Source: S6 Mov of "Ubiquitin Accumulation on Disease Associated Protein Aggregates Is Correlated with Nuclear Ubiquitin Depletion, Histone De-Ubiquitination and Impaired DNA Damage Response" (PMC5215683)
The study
The authors express aggregation-prone proteins in cultured cells, mainly a huntingtin exon 1 fragment with 91 glutamines (Htt-Q91), a model of Huntington's disease. They examine ubiquitin, histone ubiquitination and the response to DNA damage. Earlier work showed that Htt-Q91 can form inclusion bodies once its level passes a threshold, mostly in the cytoplasm and sometimes in the nucleus.

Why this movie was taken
It follows the nuclear compartment in living cells expressing the polyglutamine protein. The cells stably express YFP with a nuclear localization signal (green) and were transiently transfected with Htt-Q91-Cherry (red), so red levels may differ between cells. The frames show one panel with both colours merged; yellow means overlap of green and red. No DNA-damaging drug is mentioned for this movie. The cell line is not stated for this movie; most of the paper uses human U2OS osteosarcoma cells. Frame interval, total duration and scale are not given, and no clock or scale bar is visible in the frames supplied.

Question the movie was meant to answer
Where is the nuclear YFP marker over time in cells expressing Htt-Q91-Cherry, and does its distribution have any relation to the state of the red protein?

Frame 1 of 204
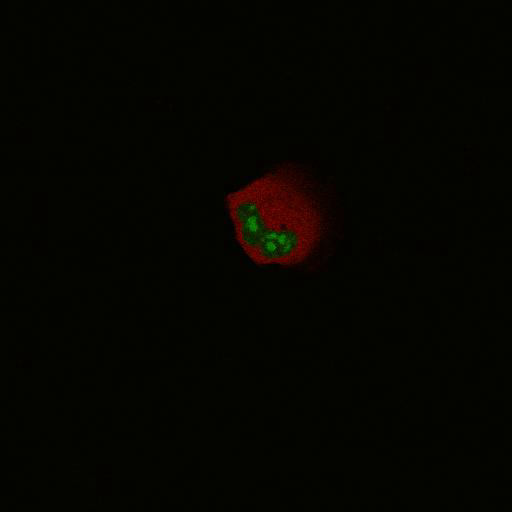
The cell is keeping two compartments separate: YFP-NLS is confined to the nucleus, while Htt-Q91-Cherry fills the cytoplasm and is largely excluded from the nucleus. Normally, importins carry NLS cargo through the nuclear pores and the Ran-GTP gradient releases it inside. A single YFP is small enough to leak back out slowly, so its nuclear concentration depends on both an intact envelope and continuing import. The marker would spread into the cytoplasm if the envelope ruptured, if import or the pore barrier failed, or if the cell entered mitosis.

Htt-Q91 is the stressor. In earlier work it stayed dispersed until its level passed a threshold and then condensed into an inclusion body, so the movie can test whether nuclear confinement changes with that transition.

Here the polyglutamine protein is still dispersed, with an even cytoplasmic signal and no bright focus. The small unlabelled spot beside the nucleus is probably a vacuole or other organelle that excludes the protein. YFP is richest in several intranuclear bodies, probably nucleoli, where basic NLS sequences often bind RNA. The nucleus is already bent and lobed, or possibly two touching nuclei in this optical section, so its shape is abnormal although its barrier appears to hold. One frame cannot show whether Htt-Q91 caused that shape.

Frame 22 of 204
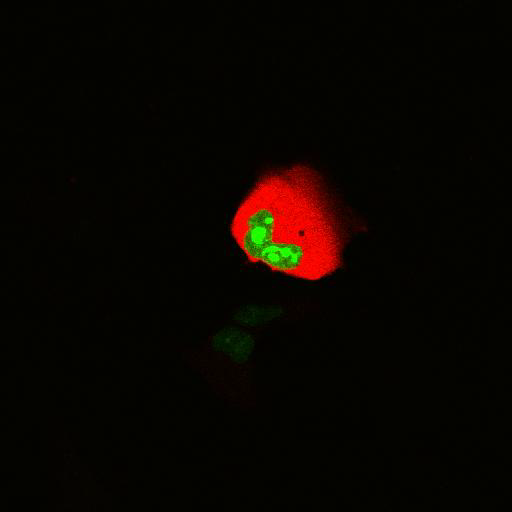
The cell is probably still making and accumulating Htt-Q91, as expected after transient transfection: its Cherry signal climbs gradually through the interval yet stays dispersed, with no inclusion visible. If the rise is real, the protein is moving toward its aggregation threshold. Nuclear YFP brightens over the same period, and two neighbouring nuclei emerge with faint YFP and barely detectable cytoplasmic Cherry. Because both markers rise in several cells, a focus or detection change could contribute, and the near-saturated cytoplasm could hide small foci.

The nuclear barrier still holds under this load. YFP remains inside the bent nucleus, and Cherry remains largely outside it. The probable nucleoli look larger and less separate, which could mean they are fusing, though bright signal also exaggerates their size. The lobed shape persists from the start, so dispersed Htt-Q91 at rising levels has not been accompanied by YFP leakage. The dim neighbours, with more compact nuclei, offer a low-expression comparison.

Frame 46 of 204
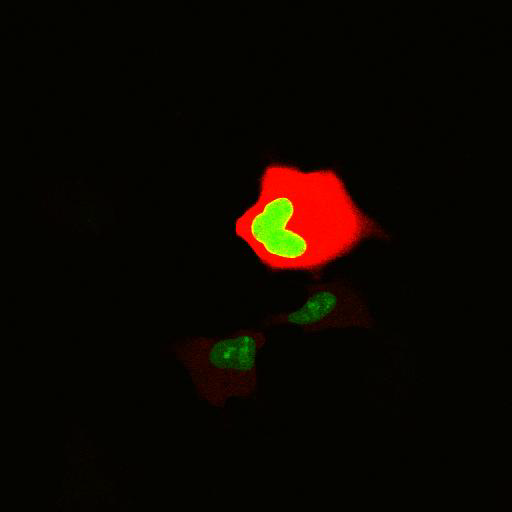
The bright cell has probably loaded still more soluble Htt-Q91 without yet nucleating a visible inclusion: Cherry rises steadily to saturation across the cytoplasm, so small foci could be hidden. Its nuclear barrier still holds back most YFP, which also climbs to near saturation inside a sharply bounded nucleus, with no obvious yellow in the surrounding cytoplasm. The nucleus now has a yellowish tint, especially at its rim. Some Htt-Q91 may be entering, since exon 1 fragments can pass through nuclear pores, but cytoplasm above and below the nucleus or YFP bleed-through could give the same overlap.

The lobes now look continuous, favouring one folded nucleus. Earlier I suggested nucleolar fusion; saturation of the nucleoplasm is the likelier reason the bodies disappear.

The neighbours brighten too, revealing probable nucleoli and weak cytoplasmic Cherry, so expression or focus is changing beyond the bright cell. They shift and change shape while keeping YFP nuclear, consistent with motile interphase cells.

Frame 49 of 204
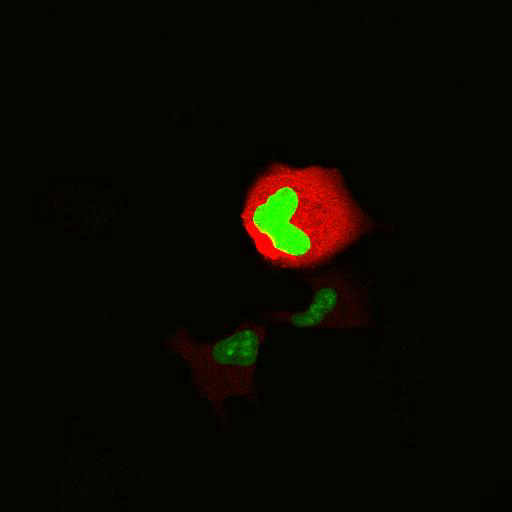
The bright cell has probably crossed the aggregation threshold: an inclusion body is forming beside the nucleus and drawing in soluble Htt-Q91. Cherry falls across the cytoplasm within a few frames, first at the thin cell margins and then throughout, while a patch between the outer side of the nucleus and the nearby cell edge stays saturated. Once a seed exists, polyglutamine fibrils typically grow by capturing diffusing monomers, which would explain a cell-wide loss with one local store. Bleaching or a focus shift is less likely because the neighbours keep their faint Cherry, and degradation alone would not leave this patch. Saturation hides when nucleation began.

The nuclear yellowish tint fades while YFP stays bright, so it came mainly from Htt-Q91 inside, above or below the nucleus, not from YFP bleed-through as I had allowed. YFP remains sharply confined, so the envelope and import appear to survive this early condensation.

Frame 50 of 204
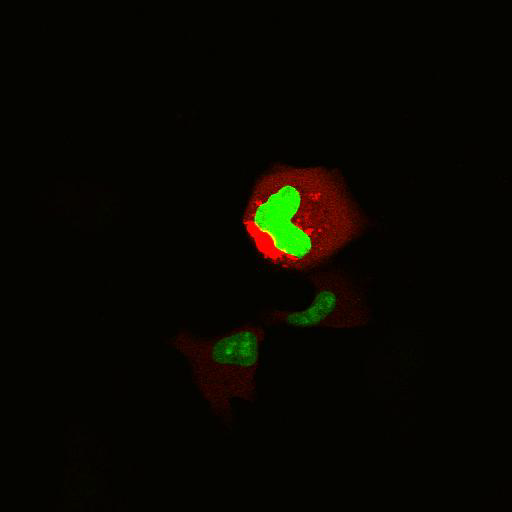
The bright cell is rapidly emptying its soluble Htt-Q91 pool into aggregates. In one frame, dispersed Cherry roughly halves throughout the cytoplasm, while the neighbours' faint Cherry holds steady. The saturated patch now stands out as a ragged-edged inclusion wedged between the nucleus and the cell edge, which supports the earlier reading of condensation. Such a fast collapse fits a supersaturated pool draining onto growing fibril ends.

Small Cherry foci also appear, mostly in the hollow of the bent nucleus. They may be independently seeded aggregates or fragments of the main one. They could also be lysosomes holding acid-resistant Cherry, previously masked by the bright cytoplasm.

The inclusion lies directly against the nucleus, with a thin line of signal overlap at the contact that could be optical. It may press on the envelope: a tiny YFP-filled bump has just appeared at the nuclear pole beside the inclusion's end, although the nuclear bend itself predates the inclusion. Cytoplasmic YFP is no higher than before the collapse, so losing most soluble Htt-Q91 has not visibly breached the nuclear barrier.

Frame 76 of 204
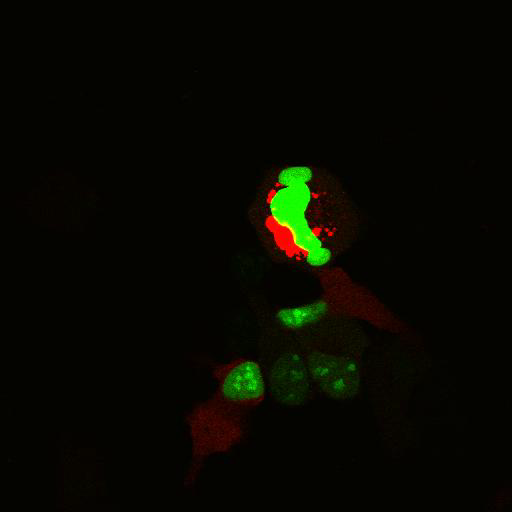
The bright cell's nucleus is herniating: YFP-filled blebs bulge from both poles soon after the soluble Htt-Q91 pool collapses. The bump beside the inclusion's end swells first, then a larger bleb emerges at the opposite pole about five frames after the collapse; both grow quickly and then largely level off. Nuclear blebs usually form where the lamina is thin or torn and pressure pushes nuclear contents outward. The inclusion, which now fits against an indented nuclear side, could supply that pressure, as perinuclear huntingtin aggregates are known to dent the lamina (PMC2593798), though cytoskeletal squeezing or lobes moving into focus could contribute. The blebs' weaker YFP probably reflects thinner volume or fewer binding sites.

Their edges are sharp and cytoplasmic YFP stays near its level before condensation, so YFP is still enclosed; most dispersed Cherry has gone and many foci persist.

The two brighter neighbours keep Cherry dispersed and their nuclei unblebbed, linking blebbing to aggregation but not proving cause. Two touching cells gradually become visible, with YFP-rich probable nucleoli. Already they hold weak YFP in the cytoplasm as well as the nucleus, and their faint Cherry is about as strong in the nucleus as outside it, so their compartments look less separate than those of the brighter neighbours.

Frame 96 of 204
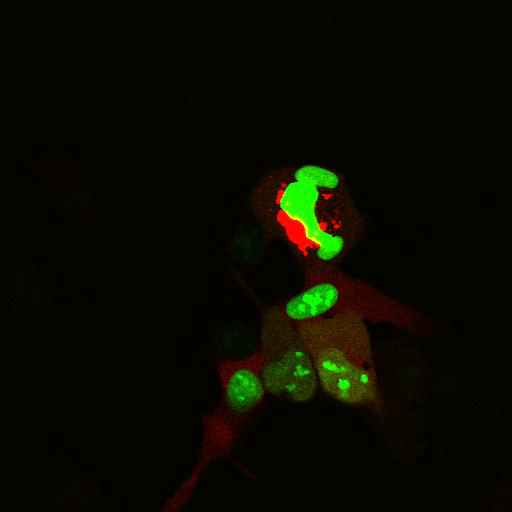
The bright cell's nuclear hernias hold nearly steady for much of this interval and then reshape near its end: the far bleb lengthens and curls, and the one beside the inclusion's end broadens toward the nuclear hollow. The nucleus as a whole keeps about the same outlined area while its main body shrinks, so contents are probably shifting into the hernias. Their sharp YFP edges suggest that their membranes still retain most of the marker; cytoplasmic YFP is barely above its earlier level. The inclusion stays wedged against the nucleus, with little soluble Htt-Q91 visibly returning.

The touching pair compartmentalizes poorly in both directions without visible inclusions. Both proteins rise in each cell. Nuclear YFP is only about three to four times its cytoplasmic level, and dispersed Htt-Q91 is about equally strong in nucleus and cytoplasm. The brighter neighbours, with similar Cherry, keep Cherry about fivefold lower in the nucleus and almost no YFP outside it, which argues against bleed-through or blur as the cause. Weak import alone would not readily let Htt-Q91 in, so a leaky envelope or pore barrier fits better; recent division remains possible. YFP stays concentrated in probable nucleoli, perhaps through binding. Cytoplasmic YFP therefore does not require a visible inclusion.

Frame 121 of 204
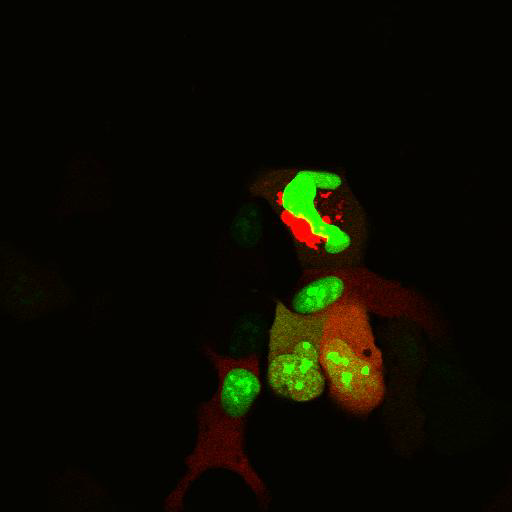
The touching pair keeps accumulating both proteins without recovering nuclear confinement. In one cell, dispersed Htt-Q91 rises about two and a half times, faster than cytoplasmic YFP, so this cell may be approaching the threshold the bright cell crossed. In the other, cytoplasmic YFP rises about threefold, somewhat faster than Cherry. These different trajectories in touching cells argue against focus alone and further against bleed-through. Htt-Q91 remains about as strong inside both nuclei as outside, so the barrier is still permeable to both proteins. Persistent cytoplasmic YFP makes recent division less likely, since import normally re-concentrates NLS cargo soon after mitosis, although the frame interval is unknown. Probable nucleoli still hold YFP, and around them the lobed nucleus of the YFP-richer cell becomes mottled, perhaps because chromatin excludes the marker.

In the bright cell, the nuclear hernias reshape rather than grow steadily: the one near the inclusion's end lengthens, then rounds back, while the far one shortens late. YFP stays sharply bounded in them, although cytoplasmic YFP may have edged up slightly. The inclusion persists at a steady size, with little soluble Htt-Q91 returning.

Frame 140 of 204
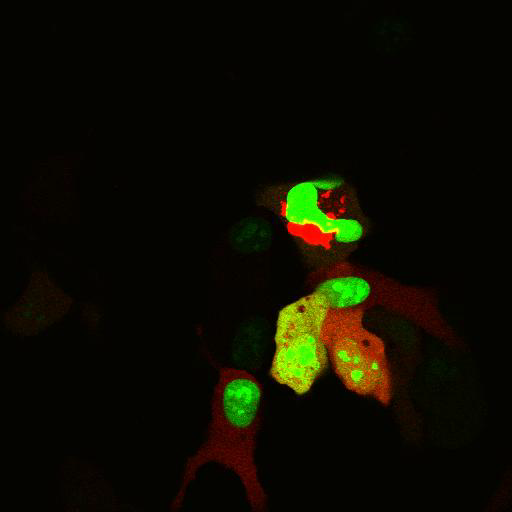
The YFP-richer cell of the leaky pair is weakening its nucleus–cytoplasm distinction while its chromatin reorganizes. Its mottled nucleus coarsens into a YFP network around dark patches, probably condensing chromatin that excludes the marker. YFP rises in nucleus and cytoplasm together, faster in the cytoplasm, so the nuclear excess falls from about 2.4-fold to about 1.5-fold or more; nuclear saturation exaggerates that drop. A YFP-rich nucleus with a recognizable border remains, so the barrier has weakened rather than vanished. Chromatin condensation could mean early mitosis, but the persistent border and probable nucleoli, slight narrowing of the cell and new dark vacuole-like spots lean toward stress. No Htt-Q91 inclusion is visible here, so poor confinement does not require one.

Its partner still holds dispersed Htt-Q91, now rising little, with some cytoplasmic YFP and a more irregular outline.

In the bright cell, the nucleus bends further around the inclusion: its waist narrows, the nearby hernia rounds into a bulb and the far one thins, perhaps partly leaving focus. Its hernias stay sharp-edged, yet cytoplasmic YFP nearly doubles while staying faint, which may be the first sign of leakage. The elongated neighbour's cytoplasm gains no YFP over this time, arguing against a general gain in detection.

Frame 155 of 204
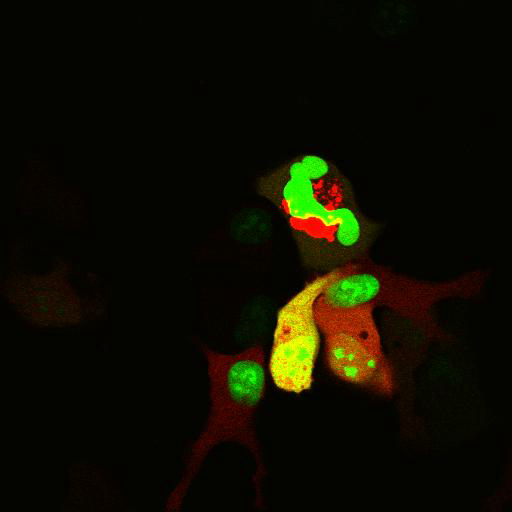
The YFP-richer cell of the leaky pair is contracting as its YFP and Cherry brighten together. Its body narrows and pulls away from its partner, leaving a thin tail toward the cell above. Both proteins rise by about a third in the unsaturated cytoplasm while the cell's outlined area falls by about a sixth, so shrinkage, thickening and continued synthesis may all contribute. The nucleus remains distinguishable by its YFP, and the probable nucleoli persist, which argues against the mitosis I considered; its mottling fades, although saturation may hide it. Stress or motile retraction both remain possible. A Cherry-rich cytoplasmic spot could be a lysosome or a small aggregate, but dispersed Htt-Q91 has not collapsed.

The bright cell is now leaking YFP measurably: its cytoplasmic YFP rises by about half again, while the faint Cherry around it hardly changes, so concentration or focus cannot explain the gain. The far hernia rounds into a bulb on a constricted neck, so its earlier thinning was probably a shift in focus or shape. The near one lengthens around the inclusion's end. Both keep sharp edges, so any opening is probably small.

In the nuclear hollow, the scattered Cherry foci multiply and crowd into a dense cluster, covering two to three times the area. Aggregates may be gathering near the centrosome, where small polyglutamine clusters assemble in other cells (PMC6322900), though some may have come into focus with the far hernia.

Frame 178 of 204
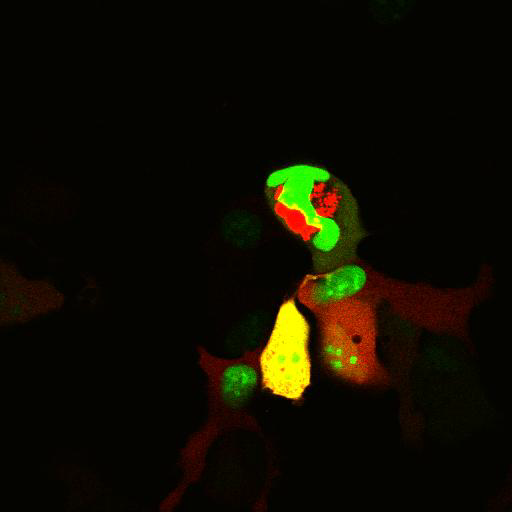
The YFP-richer cell of the leaky pair pulls in its tail as both proteins climb to near saturation, so its nuclear border can no longer be judged. The long tail thins to a strand, then the body draws away and becomes compact, although its outlined area shrinks little; thickening or further synthesis probably adds to the brightening. Only the probable nucleoli stand out, richer in YFP and poor in Cherry, and Cherry surrounds them without a nuclear gap, so dispersed Htt-Q91 still fills nucleoplasm as well as cytoplasm. Saturation could hide small aggregates, but no Cherry collapse or inclusion appears. Retraction could be motile or an early stress response. The partner also keeps dispersed Htt-Q91.

The bright cell's YFP leak grows: cytoplasmic YFP doubles over this interval while its residual Cherry stays level, so YFP itself is leaving the nucleus or failing to be imported. The hernias keep sharp outlines, so their appearance alone does not show that the envelope is sealed. Within a few frames, the far hernia flattens into a two-armed cap against the rounding cell edge, probably squeezed as that side of the cell retracts, while the inclusion turns with the nucleus and stays pressed to it. The Cherry foci in the hollow pack further into a rounded cluster and then persist.

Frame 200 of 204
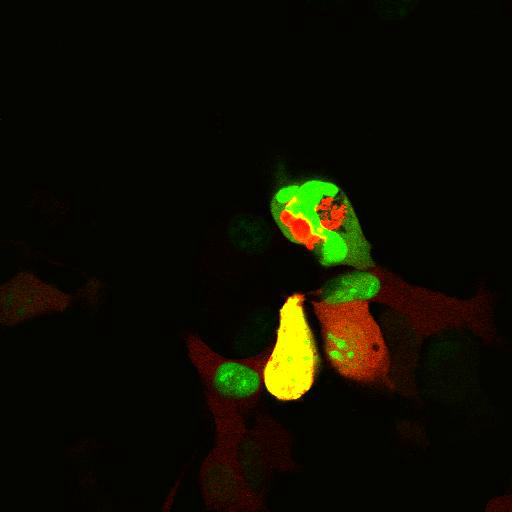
The bright cell is losing nuclear confinement faster, long after its soluble Htt-Q91 collapsed. Cytoplasmic YFP doubles again, rising most steeply partway through, and then levels off over the last few frames. Residual Cherry stays level, so this is a true gain of YFP. A rise spread over many frames suggests a small or intermittent envelope breach, leakier pores or failing import rather than one large rupture. The nucleus remains saturated, so its own loss cannot be judged. Its far cap notches into rounded lobes late on, while the inclusion stays pressed against the envelope. The inclusion and the foci in the hollow gain some YFP signal late, perhaps from overlapping cytoplasmic YFP or recruitment of it.

The contracted cell of the leaky pair repeatedly extends and withdraws its upper end along a thin strand, then rounds at its base. This favours active motility or contractility over a simple one-way retraction. It and its partner keep Htt-Q91 dispersed, so YFP leakage still occurs without a visible inclusion.

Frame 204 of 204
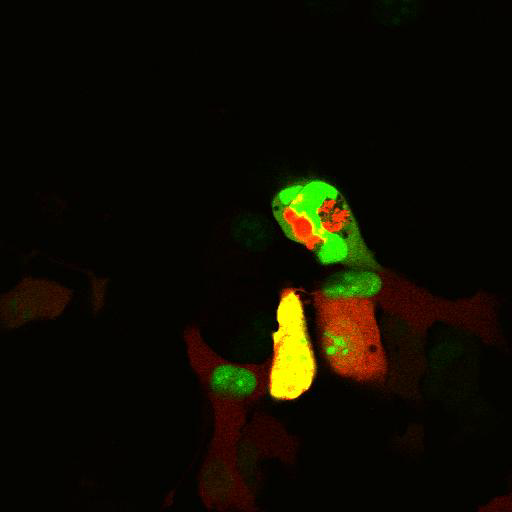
The bright cell ends the movie in a leaky state that has stopped worsening: YFP persists throughout its cytoplasm with no further rise, yet the nucleus stays at least twice as bright, with saturation hiding the true ratio. Probably a limited leak is partly offset by import or nuclear binding, rather than the nucleus having emptied. The inclusion remains pressed into it. Small dark spaces that exclude both markers lie among the foci in the hollow, and another appears near the far cap. These are probably vacuoles, so some foci may be lysosomal rather than free aggregates.

The contracted cell's base slims while its tip briefly opens a gap beside the strand, suggesting continuing contractility. In its partner, a faintly YFP-richer nucleus shows that some confinement remains, and Htt-Q91 is still dispersed.

Overall, YFP rose in the bright cell's cytoplasm gradually and long after Htt-Q91 condensed and the nucleus herniated, consistent with inclusion-related damage. The leaky pair shows that both proteins can mix across the nuclear border without a visible inclusion, so causation remains unproven.

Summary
Import through nuclear pores and an intact envelope keep YFP-NLS in the nucleus, with binding, probably in nucleoli, helping to retain it. In the bright cell, dispersed Htt-Q91 accumulated through frames 1–46 while YFP stayed nuclear and the nucleus was already bent. Around frames 49–50 the soluble Htt-Q91 pool collapsed, halving within a frame, into an inclusion against the nucleus, probably by rapid growth from a seed. The nucleus began to herniate within about five frames; the hernias then changed shape but held most of their YFP. Cytoplasmic YFP stayed near its starting level to about frame 90, was faintly raised by 140 and clear by 155, doubled by 178, doubled again by about 195 and then levelled off. Residual Cherry was nearly flat from 155 onward, so this is a slow leak or failing import rather than concentration or one large rupture. From about 146, Cherry foci packed into a dense cluster in the nuclear hollow. Two touching neighbours had cytoplasmic YFP from their first clear appearance (about frame 76), and dispersed Htt-Q91 was about as strong inside their nuclei as outside; one later contracted and brightened in both proteins. Two brighter neighbours with dispersed Htt-Q91 kept YFP nuclear and largely excluded Htt-Q91. Elapsed time is unknown; companion movies of Htt-Q91-Cherry cells were taken every three to six minutes.

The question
The movie answers partly. In the bright cell, YFP is nuclear before condensation (frames 1–46), immediately after it (49–50) and while the nucleus herniates (76–96). It appears in the cytoplasm gradually, faintly at 121–140, measurably at 155, and strongly at 178–204. Mislocalization therefore follows inclusion formation, but after a delay of about 90–100 frames. The leaky pair (76–204) shows that a visible inclusion is not required, while neighbours that keep YFP nuclear (96, 155, 204) show that dispersed Htt-Q91 is not sufficient at their levels; several dimmer cells are too faint to judge. A relation to aggregation is plausible but unproven: only one cell forms an obvious inclusion, saturation can hide small aggregates and the nuclear loss, and there is no control without Htt-Q91. In another U2OS study, cytosolic polyglutamine aggregates often deformed the nucleus and were often accompanied by blebbing (24% of cells) but rarely by rupture (about 8%, against 2% in controls); nuclear aggregates ruptured it far more often (PMC11329780).

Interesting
1. The nucleus herniates at its poles within a few frames of inclusion formation, long before obvious leakage. The inclusion may stress a weak lamina, though cell contraction or the pre-existing lobes could contribute. In other cells, nuclear blebs are long-lived sites of repeated rupture (PMC13761373), which would fit a leak that comes later; here the leak site is not visible. Confidence in the herniation is high; in its cause, low. Test with live lamin B1, DNA and cGAS reporters, and by relaxing actomyosin.

2. The leaky pair fails to separate either protein without a visible inclusion: YFP is outside the nucleus and Htt-Q91 is inside it, while the probable nucleoli keep YFP. Entry of Htt-Q91 points to a permeable barrier rather than weak import alone; small oligomers or unrelated stress could cause it. Confidence in the mixing is good; in the mechanism, low. Test with import and export kinetics, a larger NLS cargo, an envelope-rupture reporter, a short-polyglutamine control and a death marker.

3. The scattered Cherry foci in the nuclear hollow pack into a dense cluster between about frames 146 and 166, with dark spaces among them by the end. They could be aggregates gathering near the centrosome, or lysosomes holding acid-resistant Cherry; a focus shift may add to the increase. Confidence in the clustering is high; in their identity, low. Test with LAMP1, pericentrin and vimentin labelling, FRAP and microtubule depolymerization.

